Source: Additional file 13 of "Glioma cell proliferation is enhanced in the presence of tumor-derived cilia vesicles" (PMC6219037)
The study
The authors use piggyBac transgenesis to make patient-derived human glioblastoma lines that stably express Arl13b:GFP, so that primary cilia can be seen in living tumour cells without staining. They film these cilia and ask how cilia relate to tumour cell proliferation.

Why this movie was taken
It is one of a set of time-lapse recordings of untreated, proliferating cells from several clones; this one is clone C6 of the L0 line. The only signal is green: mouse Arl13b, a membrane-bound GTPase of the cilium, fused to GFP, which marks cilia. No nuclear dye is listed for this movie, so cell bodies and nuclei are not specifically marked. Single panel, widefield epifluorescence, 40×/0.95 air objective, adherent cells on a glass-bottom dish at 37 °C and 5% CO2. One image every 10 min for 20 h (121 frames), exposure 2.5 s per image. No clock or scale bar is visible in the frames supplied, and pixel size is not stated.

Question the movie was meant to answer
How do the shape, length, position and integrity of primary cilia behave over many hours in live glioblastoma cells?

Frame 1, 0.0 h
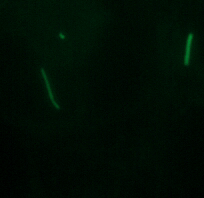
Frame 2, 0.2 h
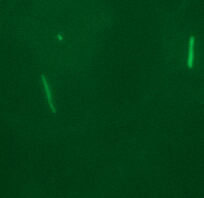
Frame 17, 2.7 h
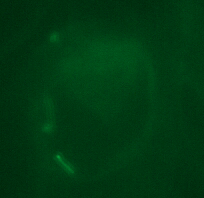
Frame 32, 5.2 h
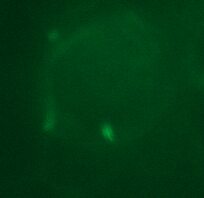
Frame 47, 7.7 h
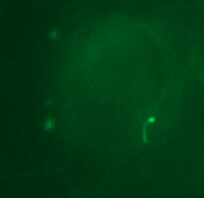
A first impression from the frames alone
One drawn-out cilium parts into two, and both facing ends carry the swelling. Seen: the cilium is drawn to about twice its length while its upper end hardly moves. It is continuous at 2.3 h and two pieces at 2.5 h. The two pieces carry about the signal of the cilium before it parted, and each is brightest at the end facing the gap. The stationary piece keeps a hooked bulb there at 3.3-4.5 h, while its other end, swollen at 0.5-1.0 h, is now thin. Established: regulated tip release in other cells usually frees small vesicles. Inference: here a large length of shaft is cut off, probably by a stuck tip and a moving cell, and membrane recoils or reseals at both cut ends. If so, the facing end of the mobile piece is a new tip and its far end is the base, which agrees with the lower end moving least at 7.7-9.7 h. Two cilia sliding apart end to end are not fully excluded, because the pieces lie at different depths.

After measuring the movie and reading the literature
A lengthening cilium breaks along its shaft
In one tumour cell, a cilium doubled in length with much less than a doubling of its fluorescent label, then broke along its shaft within 10 minutes into a stub that travelled with the cell and a long piece left behind; the authors' movie legend already reports the break, and its cause is untested.

What cannot be tested comes first. This movie has no label for the cilium's base or its microtubule core, frames 10 min apart, one focal plane and no force measurement. The cause of the break is therefore untested, and everything below concerns one cilium in one cell.

A primary cilium is a thin membrane sleeve around microtubules, rooted at its base. At the start this one is a single sharp line of about 6.6 µm. By 2.3 h it is about 13.7 µm. Its labelled Arl13b:GFP rose by only about a third, so it thinned mainly by spreading existing membrane. A distal bulb faded meanwhile. The upper end shifted at first and then held still; the lower end moved with the cell's lower edge (step correlation 0.70, p=0.004).

Between 2.3 and 2.5 h a real gap opens. Total signal is similar before and after. The upper piece shortens by about a third in 10 min and is brightest at its cut end in 10 of 10 frames. The lower piece has its bright spot facing the gap in only 7 of 10 frames and 1 of the next 10, so the claim of two facing bulbs is only partly right. The upper piece becomes puncta and is left behind; the lower piece goes with the cell and re-extends, so it is very probably the base. Two cilia sliding apart are unlikely, because their overlap should have given a bright step that is absent.

Was it torn by a held tip? The moving base, still tip and shortening fragment fit. Against it, the same stub later thins as much without breaking; the cilium was bent and broke away from its thinnest part; a stump in file 6 also shortens after ordinary release; and one left-behind punctum drifts. I give pulling 0.4, regulated cutting 0.45.

Of five other movies, four show release of a tip bulb and none shows the two-sided pattern. Files 11 and 12, the likeliest repeats, were not opened.

The authors' legend reports the cut, the fragmentation and the re-extension. Figures 3, 4 and 6 and Additional file 15 do not show this cilium. The nearest outside paper opened, PMC6699714, shows partial shedding in kidney cells. What remains as new is measured detail of a reported event, with a mechanical origin possible but unproven.

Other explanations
1. Regulated scission far down the shaft (0.45). For: the authors see cuts at varied positions; extension with little signal gain occurs again in the same stub and in file 10 (10.9k to 14.2k while 21 to 125 px); F-actin is present in some L0 cilia (Fig. 6); distal Arl13b+ puncta without acetylated tubulin exist (Fig. 4, Additional file 15), so a cut may not need axoneme severing. Against: base, not tip, did most of the moving; the distal bulb was consumed, not released.

2. Two cilia sliding apart (0.05). Final pieces carry about 107/px over 49 px and 299/px over 18 px. Overlapped in the original 41 px line they should give a step above 400/px; measured 189-256/px, no step, one-line width. This assumes lengths and contents stayed similar, and no basal-body label exists.

3. Focus artefact (under 0.02): the gap persists and widens and the pieces separate for 17 h. Sudden sharpening of the lower piece at f16 does exaggerate its peak brightness.

4. Display scaling or splice (under 0.02): noise and integrated signal are steady across the break.

5. Reversed polarity (0.07): the stationary piece fragments and is left; the other stays with the cell and re-extends. The mobile bulb's changing side (7 of 10, then 1 of 10 frames) weakens identification of its tip.

6. Light damage from 2.5 s exposures or Arl13b:GFP overexpression: not excluded; no unexposed or unlabelled live comparison.

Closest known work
Nearest: PMC6219037 (source, opened), the same event, described as release of a segment. Left as new: measured thinning, base movement with the cell edge, shortening of the cut piece, and swelling at its cut end.

PMC6699714 (Mirvis 2019, opened): live partial shedding in IMCD3 cells, tubulin in shed fragments, cuts at intermediate positions suggested. Same: mid-cilium cut. Differs: serum-stimulated kidney cells; no drawing out or left-behind piece in passages read.

PMC3541541 (Ott 2012, opened): cilia adhere to each other for hours. Makes a held tip plausible; no tearing in passages read.

PMC7252506 (2020, opened): most ciliary membrane shed at apical abscission, retained Arl13b particle regrows. Same: stub rebuilds. Differs: near-base cut, neural tube.

Seen only as search results, not opened: PMC7105448 (optical trap on cilium tips), PMC8492061 (C. elegans tip vesicles), PMC6655744 (spectrin and membrane tension). The source's refs 41 and 42 on tip excision were not read.

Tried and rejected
- Untilting as the cause of lengthening: rejected.
- Two overlapping cilia: density argues against.
- Strict signal conservation during lengthening: rejected, +34%; my first statement of 'within 30%' was too tight.
- Break at the thinnest point: not so.
- Thinning as proof of pulling: rejected, the same stub does it later without breaking.
- Bulb always at the facing end of the mobile piece: rejected, 7 of 10 then 1 of 10 frames.
- Prompt two-sided bulbs as a general result of excision: 0 of 4.
- Firm dish adhesion of the left-behind piece: not shown, upper punctum drifts about 18 px.
- Rim tracking fails at f1 and after about f20; file 10 trace mis-routed at f15.

